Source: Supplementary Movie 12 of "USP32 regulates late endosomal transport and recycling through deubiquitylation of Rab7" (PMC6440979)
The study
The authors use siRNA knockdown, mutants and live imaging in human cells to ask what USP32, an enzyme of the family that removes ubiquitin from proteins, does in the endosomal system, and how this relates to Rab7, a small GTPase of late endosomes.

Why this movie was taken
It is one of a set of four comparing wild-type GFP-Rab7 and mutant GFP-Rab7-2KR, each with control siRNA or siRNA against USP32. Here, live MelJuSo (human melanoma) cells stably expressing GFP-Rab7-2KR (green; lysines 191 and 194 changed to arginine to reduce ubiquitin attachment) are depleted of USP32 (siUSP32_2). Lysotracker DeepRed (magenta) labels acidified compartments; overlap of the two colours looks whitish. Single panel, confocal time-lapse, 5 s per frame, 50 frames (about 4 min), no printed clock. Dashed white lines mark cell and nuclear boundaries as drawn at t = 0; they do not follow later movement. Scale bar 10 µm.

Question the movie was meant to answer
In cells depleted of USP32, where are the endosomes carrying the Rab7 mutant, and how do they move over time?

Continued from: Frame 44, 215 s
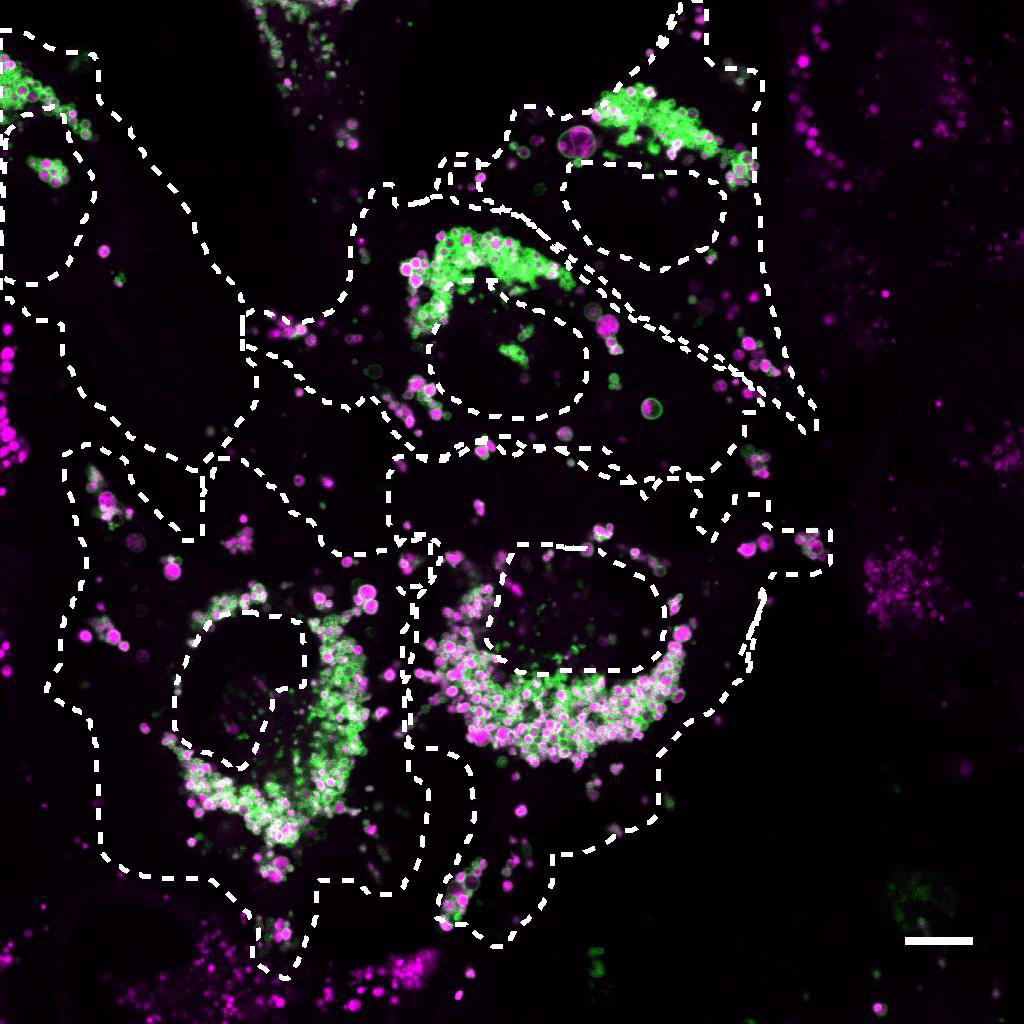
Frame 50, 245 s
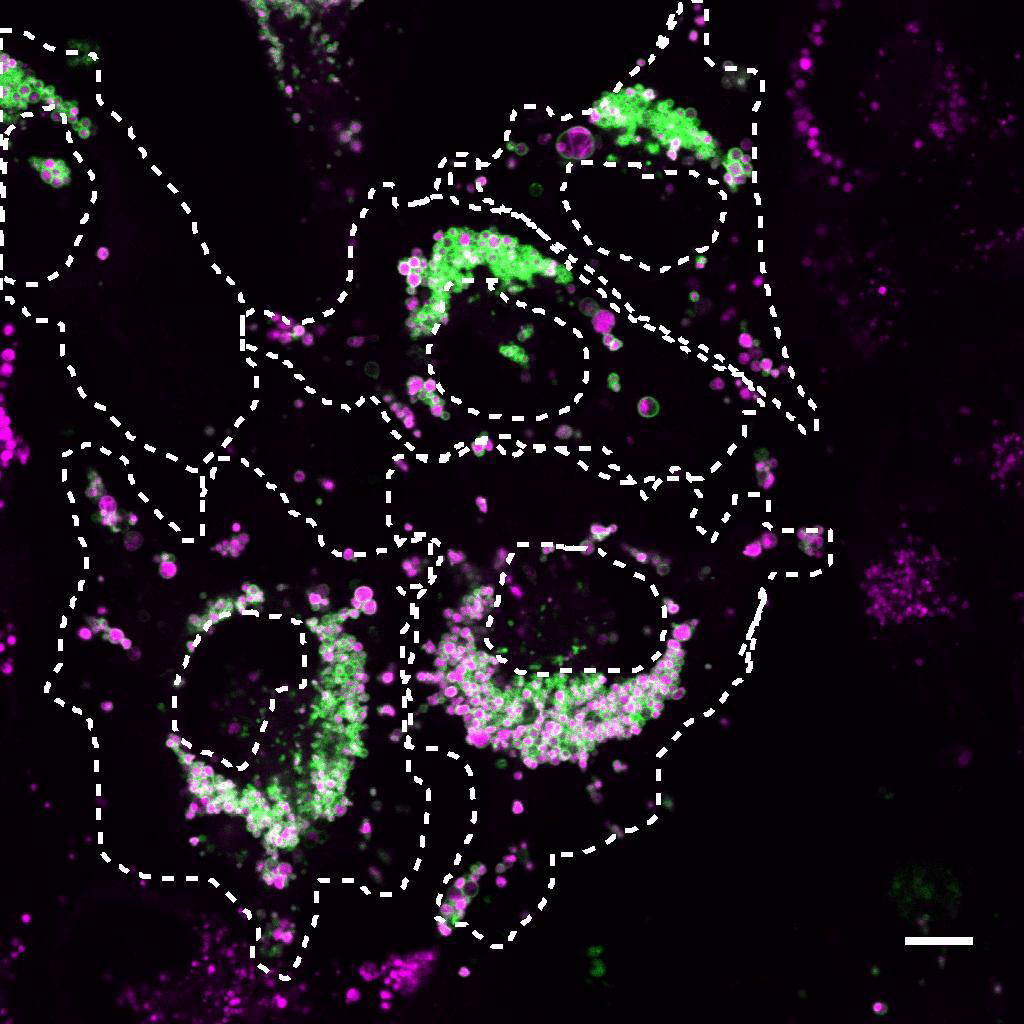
The perinuclear Rab7-2KR pool is still anchored at the end of the recording: over four minutes each crescent keeps its area to within about 10% and its centre to within about a micron, and its mix of acidified and Lysotracker-poor organelles. Traffic at the edges has therefore produced no visible dispersal.

Exchange at the margins is small but not zero. Beside the lower-left nucleus, the acidic organelle that separated from the crescent's outer edge moves about a micron farther out and now lies 3–4 µm from where it began; its slow pace suggests a restrained or weakly pulled cargo. The acidic cluster above that nucleus drifts another micron or so outward.

In the upper-left cell, the small Rab7-rich organelle disappears after 235 s, moved away or lost from focus. In the lower-right cell, the leader is nearly still within the nuclear outline.

The system thus combines stable perinuclear retention with sparse two-way peripheral movement that is mostly slow and hesitant, interrupted by a few faster runs. If USP32 acts by deubiquitinating Rab7 at these lysines, 2KR should blunt the effect of its depletion; only comparison with the companion movies can test that.

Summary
Rab7 on late endosomes and lysosomes recruits effectors that, in other work, link them to dynein, kinesin and recycling machinery. Here Rab7-2KR still coats many Lysotracker-filled organelles, so the mutant reaches acidified compartments in USP32-depleted cells. From 0 to 245 s, each outlined cell keeps most of its Rab7-2KR organelles in a dense crescent on one side of the nucleus. Crescent areas stay within about 10% and centres within about a micron; organelles at the edges jostle, but no stream leaves. Dynein pulling, ER tethering or crowding could hold the pool.

The sparse outer organelles are more mobile. In the lower-right cell, two acidic organelles creep inward by 70 s and stall by 105 s; the thinly coated leader then creeps on from 105 to 215 s, ending within the nuclear outline, while the Rab7-coated follower reverses by 160 s and slips back by 190 s. Others run faster: an acidic organelle between the central and lower-left cells travels 9 µm from 80 to 105 s and returns 6 µm by 130 s, and a Rab7-rich organelle in the upper-left cell moves about 10 µm outward from 160 to 175 s, then turns back. One acidic organelle separates from the lower-left crescent at about 205 s. Reversals suggest competing motors, and slow creeping suggests restraint by contacts.

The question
Rab7-2KR endosomes sit mainly in perinuclear crescents, with a minority scattered to the cell edges. The frames at 0, 70, 135, 190 and 245 s show this distribution persisting in every outlined cell. Movement is mostly local; a few peripheral organelles shift by several microns in either direction, best seen from 80 to 130 s and 160 to 190 s, although focus changes and the 5 s interval make some identities uncertain. The movie clearly answers where the compartment is and that it stays there for four minutes, and partly answers how individual organelles move. Alone it cannot show whether USP32 loss or the mutation causes the pattern. In the companion fields, large clusters hold about 95% of the Rab7 signal in both controls, about half with wild-type Rab7 after USP32 depletion, and about 84% here. That fits the mutation blunting the scattering, but it is one field per condition.

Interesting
1. Neighbouring cells keep different crescents throughout: Lysotracker-rich in the two lower cells, Rab7-rich and Lysotracker-poor in the upper ones. Mutant expression level, maturation or pH could differ. The difference is clear, its cause unknown; ratiometric pH probes and LAMP1 staining, compared with GFP level per cell, would test this.

2. Compact Rab7-2KR islands lie within the nuclear outlines of the upper-left and central cells and hardly move in four minutes. They could be anchored above or below the nucleus, or sit in a nuclear fold. Their persistence is certain, their depth is not; z-stacks with nuclear-envelope and ER markers would settle it.

3. The large Rab7-coated vacuole in the central cell has Lysotracker in only part of its lumen, always on the side facing the nucleus (0 to 245 s). This could be intraluminal vesicles or undigested content fixed to one side of a swollen endosome that does not tumble. I am sure of the lasting unevenness, less of its meaning; correlative electron microscopy or a CD63 marker would test it.

